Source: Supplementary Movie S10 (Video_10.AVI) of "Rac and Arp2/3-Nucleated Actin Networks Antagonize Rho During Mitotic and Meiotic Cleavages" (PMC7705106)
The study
The authors alter Rac and Arp2/3 activity in sea urchin embryos (mitosis) and sea star oocytes (meiosis), and film actin, active Rho and microtubules to ask what these proteins do in cytokinesis.

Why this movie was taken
It compares two living Patiria miniata (bat star) oocytes during meiosis I, after maturation was induced with 1-methyladenine. Left, labelled "WTRac": oocyte injected with wild-type Rac. Right, labelled "Q61L Rac": oocyte injected with constitutively active Rac. White is rGBD-GFP, a rhotekin-based sensor that labels zones of active Rho; red is mCherry-EMTB, which labels microtubules. Spinning disk confocal, 14°C; a 20 µm medial slab (0.5 µm steps) was taken every 30 s. This file has 10 frames and no printed clock or scale bar; whether every acquired time point is included is unsure.

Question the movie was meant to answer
Does constitutively active Rac change where and when Rho is active, how the spindle behaves, or how the oocyte divides, compared with wild-type Rac?

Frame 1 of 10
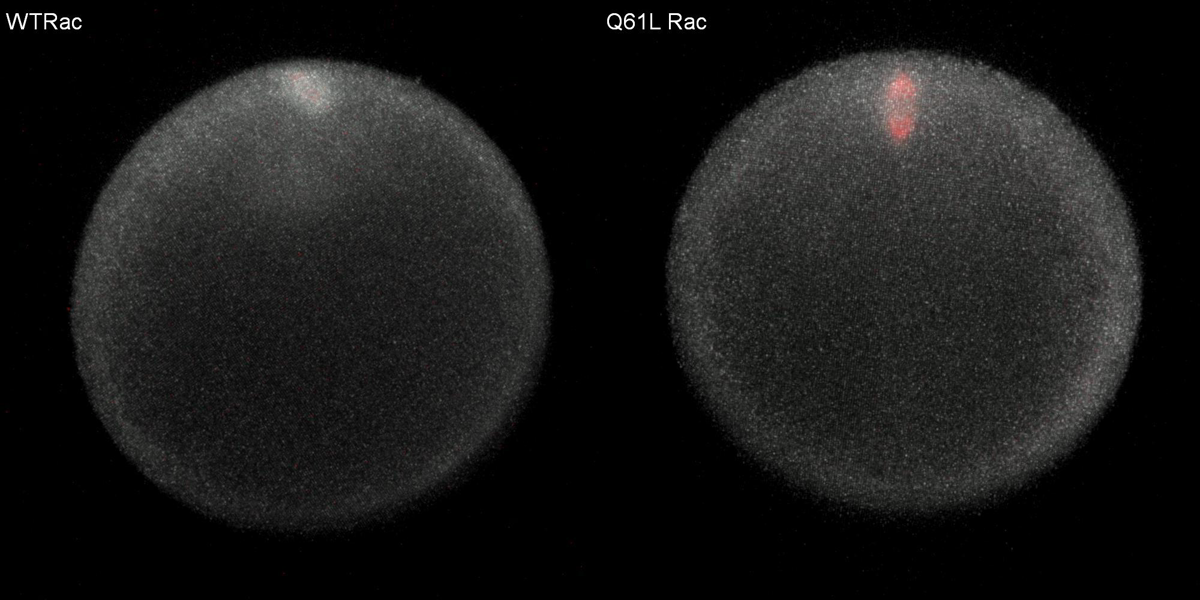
Each bat star oocyte is a large cell preparing to discard half its homologous chromosomes in a tiny polar body. In sea star oocytes generally, 1-methyladenine triggers Cdk1 activation and nuclear breakdown, and a small meiotic spindle anchors end-on to the animal cortex. As Cdk1 activity falls at anaphase, Ect2 switches on Rho. A Rho-driven contraction wave crosses the cortex toward the animal pole, and a Rho ring around the spindle pinches off the polar body through actomyosin. Rac, acting through Arp2/3, builds branched actin that may oppose this contractility; Q61L Rac, locked in its GTP-bound state, tests whether excess Rac blocks Rho or the division itself.

Both oocytes are still round and undivided, with their spindles at the animal pole. The control spindle lies obliquely just under the cortex, its weak EMTB signal embedded in rGBD haze. The Q61L spindle stands perpendicular to the surface, with two EMTB-rich halves and a paler middle, consistent with metaphase or early anaphase. Its stronger EMTB may only reflect how much probe was injected. Neither cortex shows a sharp Rho band, so the broad rGBD signal, including that around the control spindle, is probably largely unbound sensor. The two cells may not be at exactly the same stage.

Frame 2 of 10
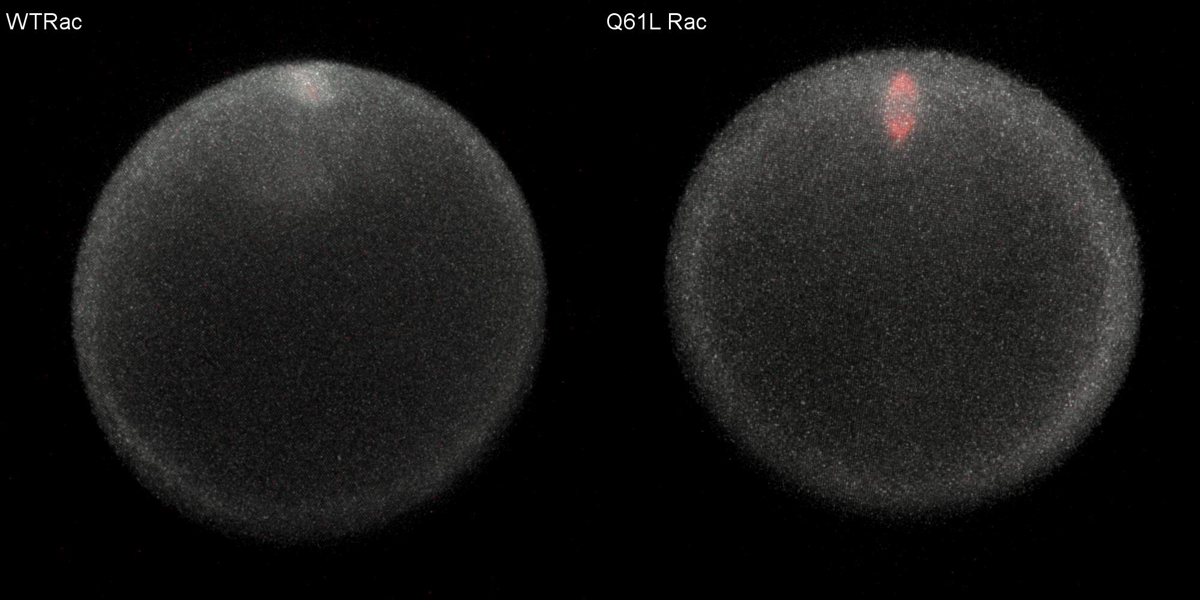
The control oocyte is starting to change shape, probably because the surface contraction wave is already crossing it. It has become about 2% taller along the animal-vegetal axis and slightly narrower, with its lower flanks hardly different. In starfish oocytes generally, this wave starts at the vegetal pole, squeezes the equator most strongly and ends at the animal pole (PMC5636809), so slight elongation is what a wave near the waist would produce. The change is small, rGBD has risen only slightly on the flanks and no distinct Rho band accompanies it, so a shift of the cell remains possible. The spindle stays oblique under the animal cortex. Its outer EMTB patch is fainter, but its inner end is about as deep as before.

The Q61L oocyte stays round, with its spindle upright, two-lobed and unchanged in length. Active Rac has not disrupted bipolarity, but the outer pole's EMTB ends below the surface by about 6% of the cell diameter, so attachment to the cortex is not shown. Its effect on Rho cannot be judged until the control forms a clear zone.

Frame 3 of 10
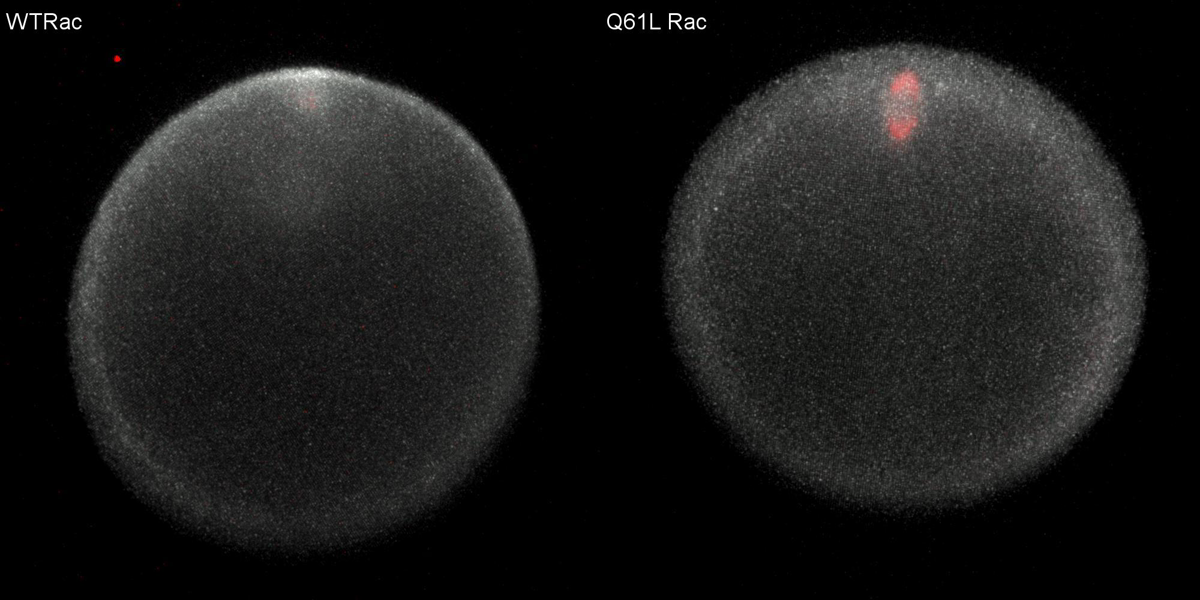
The control oocyte has now switched on Rho at its animal cortex. The rGBD signal has sharpened from haze into a thin rim, brightest directly over the spindle and fading down both flanks, while the vegetal cortex stays diffuse. This fits falling Cdk1 activity releasing Ect2 as the contraction wave passes into the animal half. The shape agrees: the waist has flattened, the animal end is more pointed, and the cell is now about 3% taller than wide, so the elongation looks like real actomyosin tension near the equator. The vegetal part of the wave, if there was one, came before or too weakly to see. The outer EMTB patch is no longer distinct, perhaps partly because the bright rim hides it, and the inner one has not moved closer to the surface.

The Q61L oocyte forms no comparable Rho rim and widens only slightly. Its spindle is at most marginally longer, with EMTB more concentrated at the poles and a paler middle, possibly anaphase. Active Rac may be suppressing cortical Rho, but this cell could simply be at an earlier stage.

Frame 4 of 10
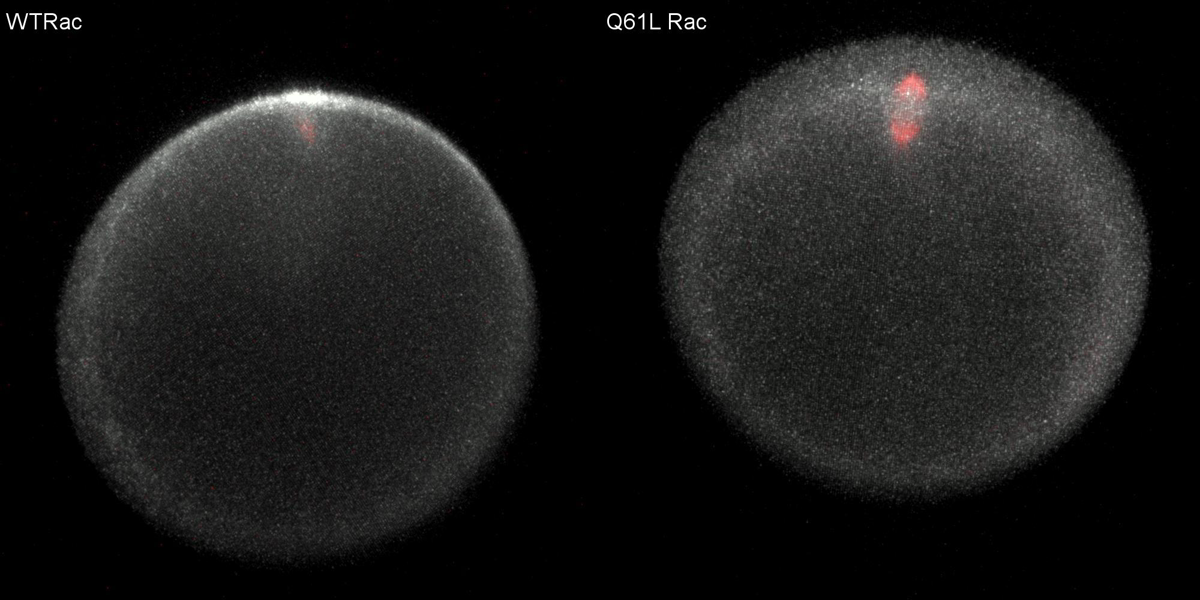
The control oocyte is gathering active Rho into a cap where the polar body should form, as the contraction wave climbs toward the animal pole. The flattened stretch of cortex, near the waist in the previous frame, now lies on the upper flanks, most clearly on one side, while the equator has rounded out again. rGBD has followed: it is strongest in a compact patch over the spindle, still bright down both upper flanks and low at the vegetal cortex. Ect2 near the spindle pole may reinforce Rho at the cap. The oocyte has also lost its elongation, shortening along the animal-vegetal axis and widening, as expected once the squeeze leaves the waist. EMTB forms a short oblique streak ending just beneath the cap. No ring or bulge is visible yet.

The Q61L oocyte still lacks a Rho rim, and its cortex shows no travelling flat band, although the cell has become about 5% wider than tall. Its spindle is slightly longer, with compact poles and a paler middle, making anaphase more likely. That weakens the idea that it is merely too early and favours Rho suppression by active Rac, though delay is not excluded. Its outer pole is no closer to the surface.

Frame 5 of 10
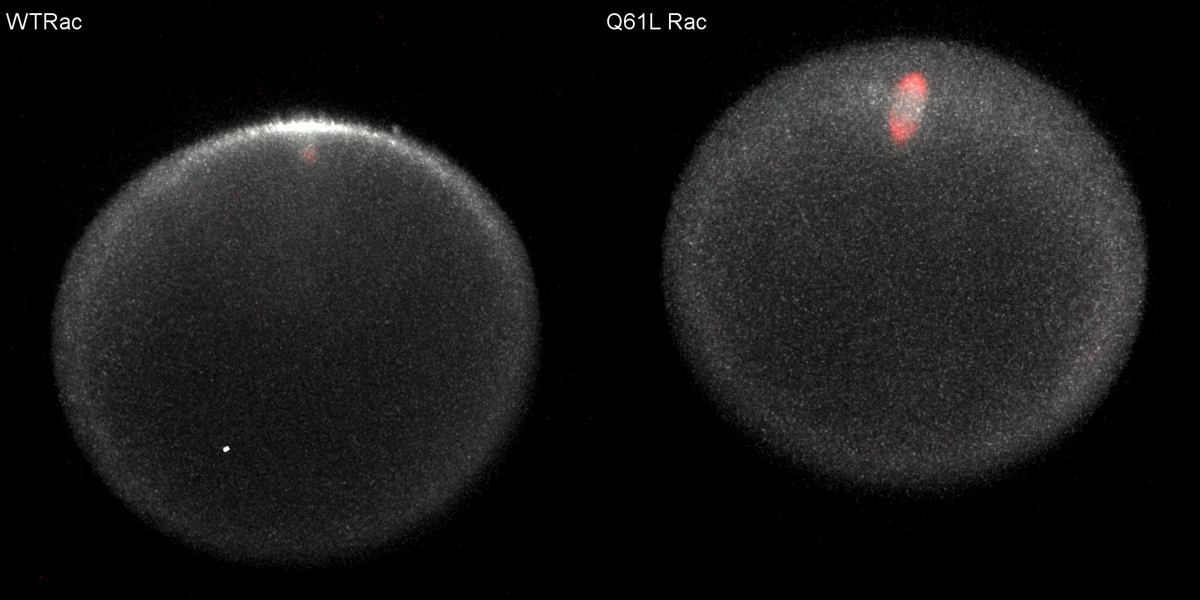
The control oocyte is contracting hardest at its animal end, where the active Rho cap has broadened into a bright plate over the spindle. The flat stretch of cortex has moved up again, from the upper flanks to the shoulders beside the cap, so the wave is closing in on the spindle. The animal surface has sunk toward the cell centre while the vegetal side has barely moved, leaving the cell about 6% wider than tall, as expected if Rho-driven myosin is tensing this cortex. Active Rho on the flanks has become more diffuse, probably because the wave has passed there. The cap's outer edge looks ruffled, as compressed membrane would. Only a spot of EMTB remains visible below the cap, at the same depth as before; the saturated rGBD would hide an outer pole lying within it, so spindle shortening cannot be inferred. No polar body has emerged.

The Q61L oocyte still lacks focused cortical Rho. Its poles are as far apart as at any time so far, EMTB has strengthened at both, and rGBD is starting to brighten in the spindle middle. This keeps anaphase likely. The outer pole has not yet approached the surface.

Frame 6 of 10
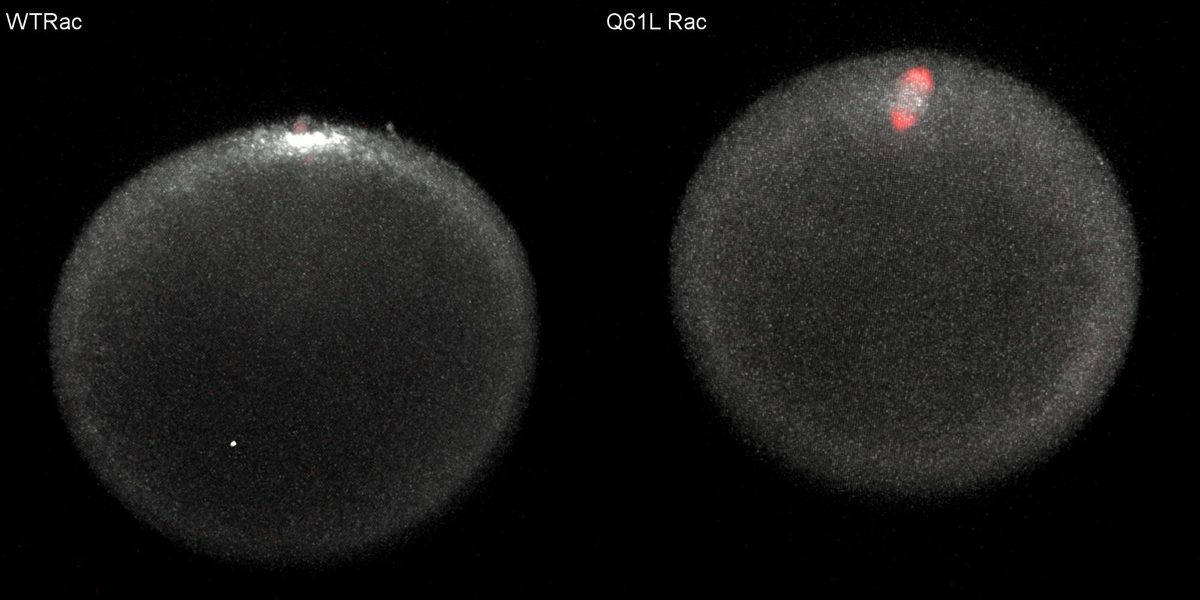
The control oocyte has begun pushing out its first polar body, with active Rho now marking the probable division plane. EMTB appears in a small surface bump outside the brightest rGBD, while a fainter EMTB patch remains just inside it, so the Rho zone lies between what are probably the two spindle poles. Rho has compacted from a broad surface plate into a shorter, thicker band below the bump, as expected for a ring seen side-on in this slab. The flanks are more diffuse and the animal cortex is at its flattest, fitting a wave that has arrived at the pole. Central spindle Ect2 probably holds Rho at the band. In other starfish oocytes, blocking the wave's contraction leaves protrusion intact but prevents pinching off (PMC5636809), so the bulge and the ring may be driven separately. Abscission cannot be judged yet.

The Q61L oocyte also now shows active Rho at its spindle: rGBD has built up across the spindle middle, with a small bright speck to one side, though no cortical cap or clear band. The cell is rounder, the spindle slightly shorter and more tilted, and its outer pole has moved toward the surface. The two cells therefore seem closer in stage than their cortices suggest.

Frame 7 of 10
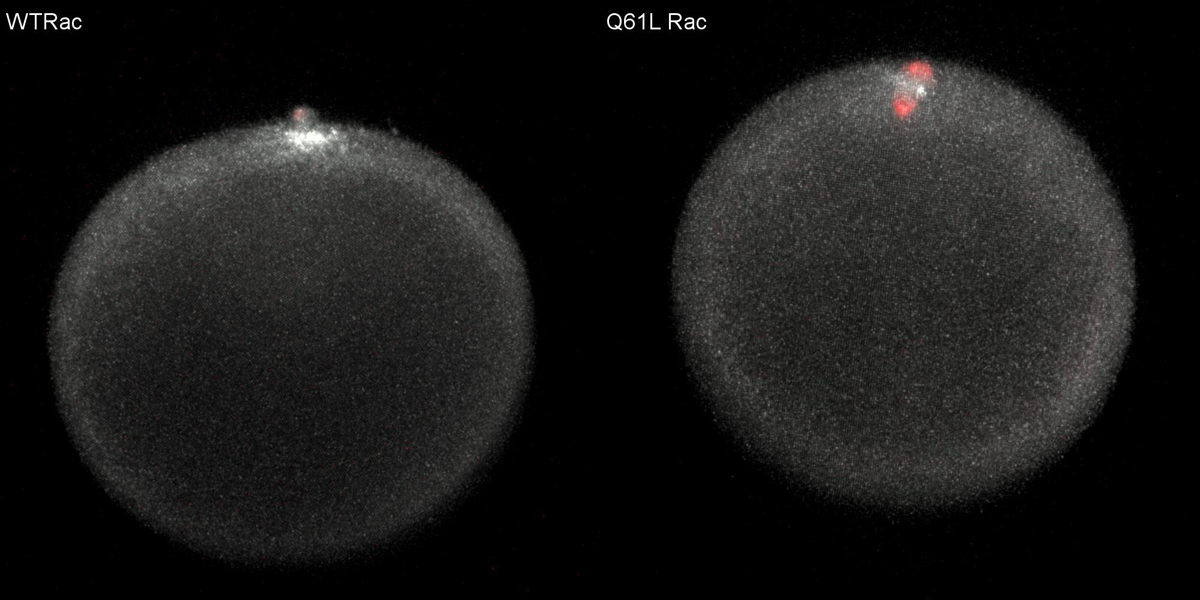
The Q61L oocyte is focusing active Rho at its spindle, so constitutively active Rac has not abolished Rho activation. rGBD has gathered into a bright focus beside the spindle middle, with a fainter streak reaching toward the surface on the other side. Central spindle Ect2 is probably activating Rho here, but this slab cannot separate membrane folding in beside the spindle from sensor on the spindle itself. The outer pole has nearly reached the animal surface and the inner pole has followed it outward faster, so the poles are about a sixth closer together. The control placed its own division-site Rho only about one frame earlier, so a long delay is unlikely. No cortical rim came first here, whereas in the control it did; active Rac may therefore block the cortical wave while sparing the spindle-linked pool.

The control polar body has grown into a distinct bud carrying EMTB, while active Rho narrows at its base, consistent with a closing ring. The inner EMTB patch is no longer clear, and abscission cannot be judged.

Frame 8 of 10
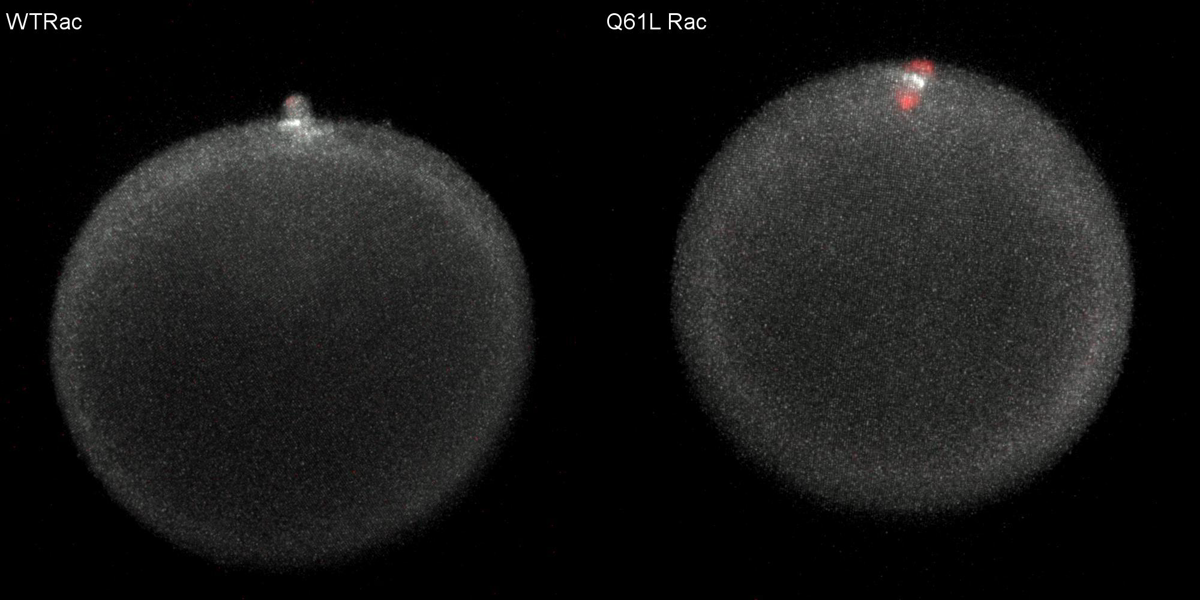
The control oocyte is narrowing its Rho zone while its polar body keeps growing. Active Rho has shrunk from a broad patch to a thin, bright bar at the base of the bud, with a fainter trail running inward on one side. This is what a tightening ring seen edge-on would look like, though the trail could be membrane drawn in at an angle or sensor at the spindle remnant. The bud is now a taller column with EMTB near its tip, probably extended by cytoplasm pushed through the neck. The neck is still wide, so there is no evidence of abscission.

The Q61L oocyte has strengthened its Rho zone into a short, oblique band across the gap between the two EMTB patches. That placement fits Ect2 activating Rho around the central spindle. The outer EMTB patch has flattened against the surface while the inner one keeps moving outward, so the poles draw still closer together, unlike an elongating anaphase spindle, unless it is tilting out of the plane. Active Rac thus permits local Rho activation, but there is still no broad cap and no distinct bud.

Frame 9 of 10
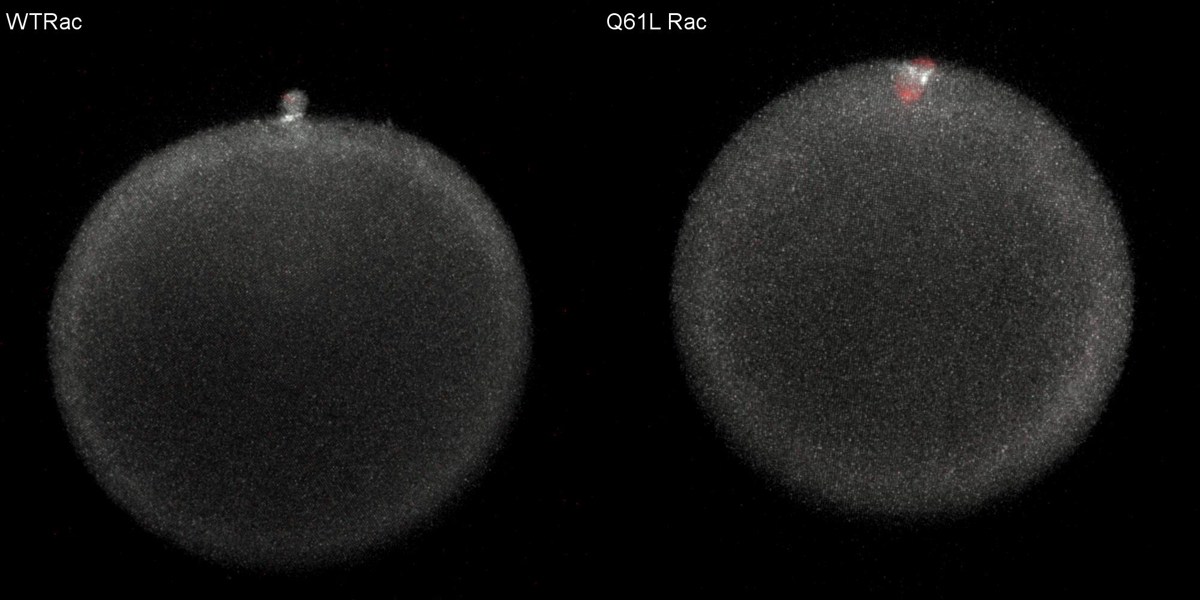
The control oocyte is closing the neck of its polar body. The bud has rounded from a column into a small sphere, and active Rho has shrunk to a short, bright bar at its pinched base, as expected for a ring nearing the end of its constriction. The inward Rho trail has mostly faded, so it was probably transient sensor near the spindle remnant or folded membrane. EMTB in the bud is faint. The bud still touches the oocyte, so abscission is not shown.

The Q61L oocyte keeps active Rho between its spindle poles, but the zone is now patchier and reaches closer to the surface beside the outer pole. This could be a small furrow seen at an angle. Both EMTB patches are dimmer, and the inner one has again moved outward, shortening the distance between the poles. The animal surface remains smooth, so Rho activation has not yet produced a bud. Active Rac may be making the cortex resist deformation, though delay is still possible.

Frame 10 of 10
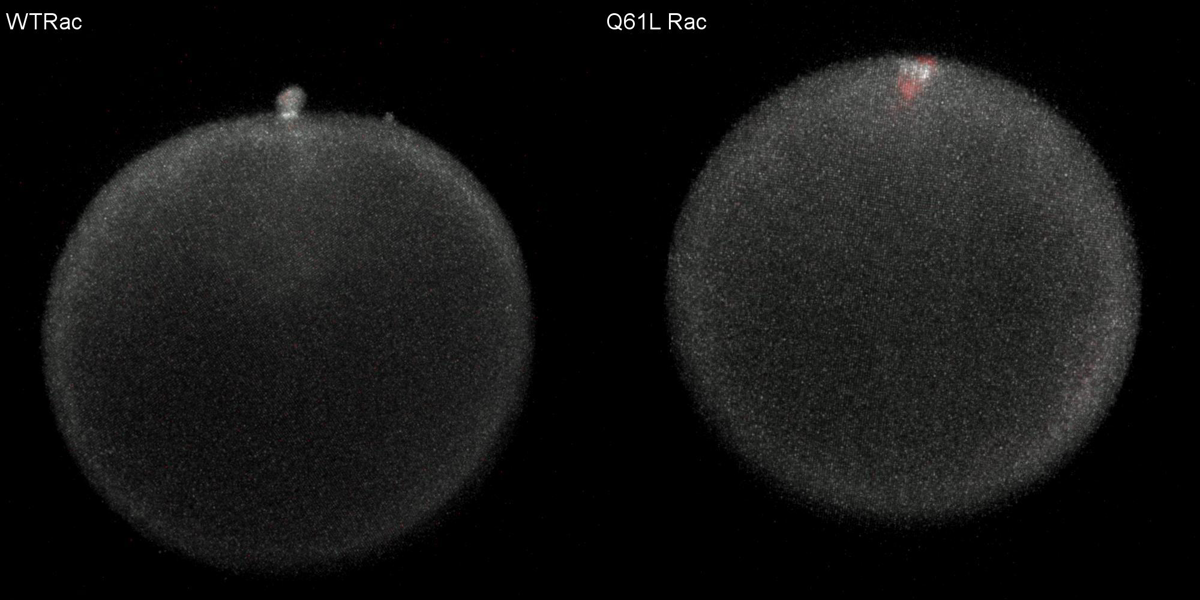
The Q61L oocyte still holds active Rho at its spindle without having made a polar body. The zone is somewhat dimmer but no more spread out, and part of the loss matches dimming of the whole cell. It lies between the two EMTB patches, nearer the outer one, and reaches the animal surface on one side, which stays smooth. The inner EMTB patch has narrowed to a cone with a faint inward tail, and the spindle is fainter, short and more tilted, but its inner pole has hardly moved. Active Rac may, through branched actin, keep Rho from organising a contractile ring or keep the cortex too stiff to bulge. Losing the wave alone may not explain the missing bud, since other starfish oocytes still protrude a polar body when the wave is suppressed (PMC5636809). A late division is not excluded, because the movie ends here.

The control oocyte keeps its small polar body, with active Rho still at its narrow base, so the ring has neither visibly finished nor let go. Both cells look slightly larger here, so the rise of the control's animal cortex need not mean relaxation. In this pair, active Rac permitted spindle-linked Rho, but neither a broad cortical cap nor budding was seen.

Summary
A sea star oocyte divides very unequally in meiosis: its spindle sits at the animal cortex, and Rho drives actomyosin to pinch off a polar body around one pole. If these are consecutive 30 s time points, the movie spans about 4.5 min, but this is uncertain.

The control oocyte begins undivided, with a contraction wave probably already under way. A flattened band of cortex moves from the waist (frame 3, about 1 min) over the upper flanks to the animal pole (frame 6, 2.5 min), while active Rho rises into a cap there (frames 3–5). A bud carrying EMTB emerges at frame 6, and Rho narrows to a bar at its neck (frames 7–9, 3–4 min). The bud is still attached at frame 10, so abscission is not shown.

The Q61L oocyte keeps a bipolar spindle and becomes at most about 6% wider than tall (frame 5), without a travelling flat band or Rho rim. Rho brightens in the spindle middle from frames 5–6, becomes a focus at frame 7 and a band between the poles at frame 8. It persists, dimmer, at frame 10 without a bud.

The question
The movie answers partly. Rho differs in place: the control shows a broad cortical cap before a bud-neck band, whereas Q61L shows only a zone between its poles. That zone focuses about one frame after the control's, so delay alone is a poor explanation for the missing cortical rim. Active Rac does not prevent bipolarity, the outer pole reaching the surface, or local Rho activation. The control buds from frame 6; Q61L never does. This fits Rac limiting cortical Rho and deformation. Two companion movies support it: with the Arp2/3 inhibitor CK-666, a Q61L oocyte shows a Rho rim that peaks first vegetally and last at the animal pole, and a Q61L/F37A oocyte also regains a cortical Rho rise; neither buds over some 15 min. One cell per condition, unknown expression levels and an early end still leave permanent failure unproven here.

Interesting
1. The Q61L poles first separate slightly, then come about a third closer together (frames 6–10) while Rho is active between them and the spindle tilts. Without a bud, the spindle may be collapsing against an unyielding cortex, perhaps leaving both chromosome sets inside. Shortening: fairly sure, though tilt out of the plane could contribute; fate: a guess. Test with full 3D stacks, labelled chromosomes and longer filming.

2. Rho may have separable wave and spindle pools, with active Rac suppressing the wave through Arp2/3 and blocking budding some other way. In other starfish oocytes, suppressing the wave leaves polar body protrusion intact (PMC5636809), and restoring it here does not rescue budding. Moderately sure. Test by switching Rac on only after the wave has passed, and by imaging Ect2 and F-actin with matched staging.

3. A bump on the control's shoulder, visible in frame 1 and again from frame 5, lies closer to the spindle at frame 6 and slightly farther away by frame 10. If it is the same bump, fixed to the membrane, the animal surface gathers toward the division site and then eases. Low confidence, since it is not seen in frames 2–4 and the oocyte could rotate. Test by tracking surface beads with and without myosin inhibition.

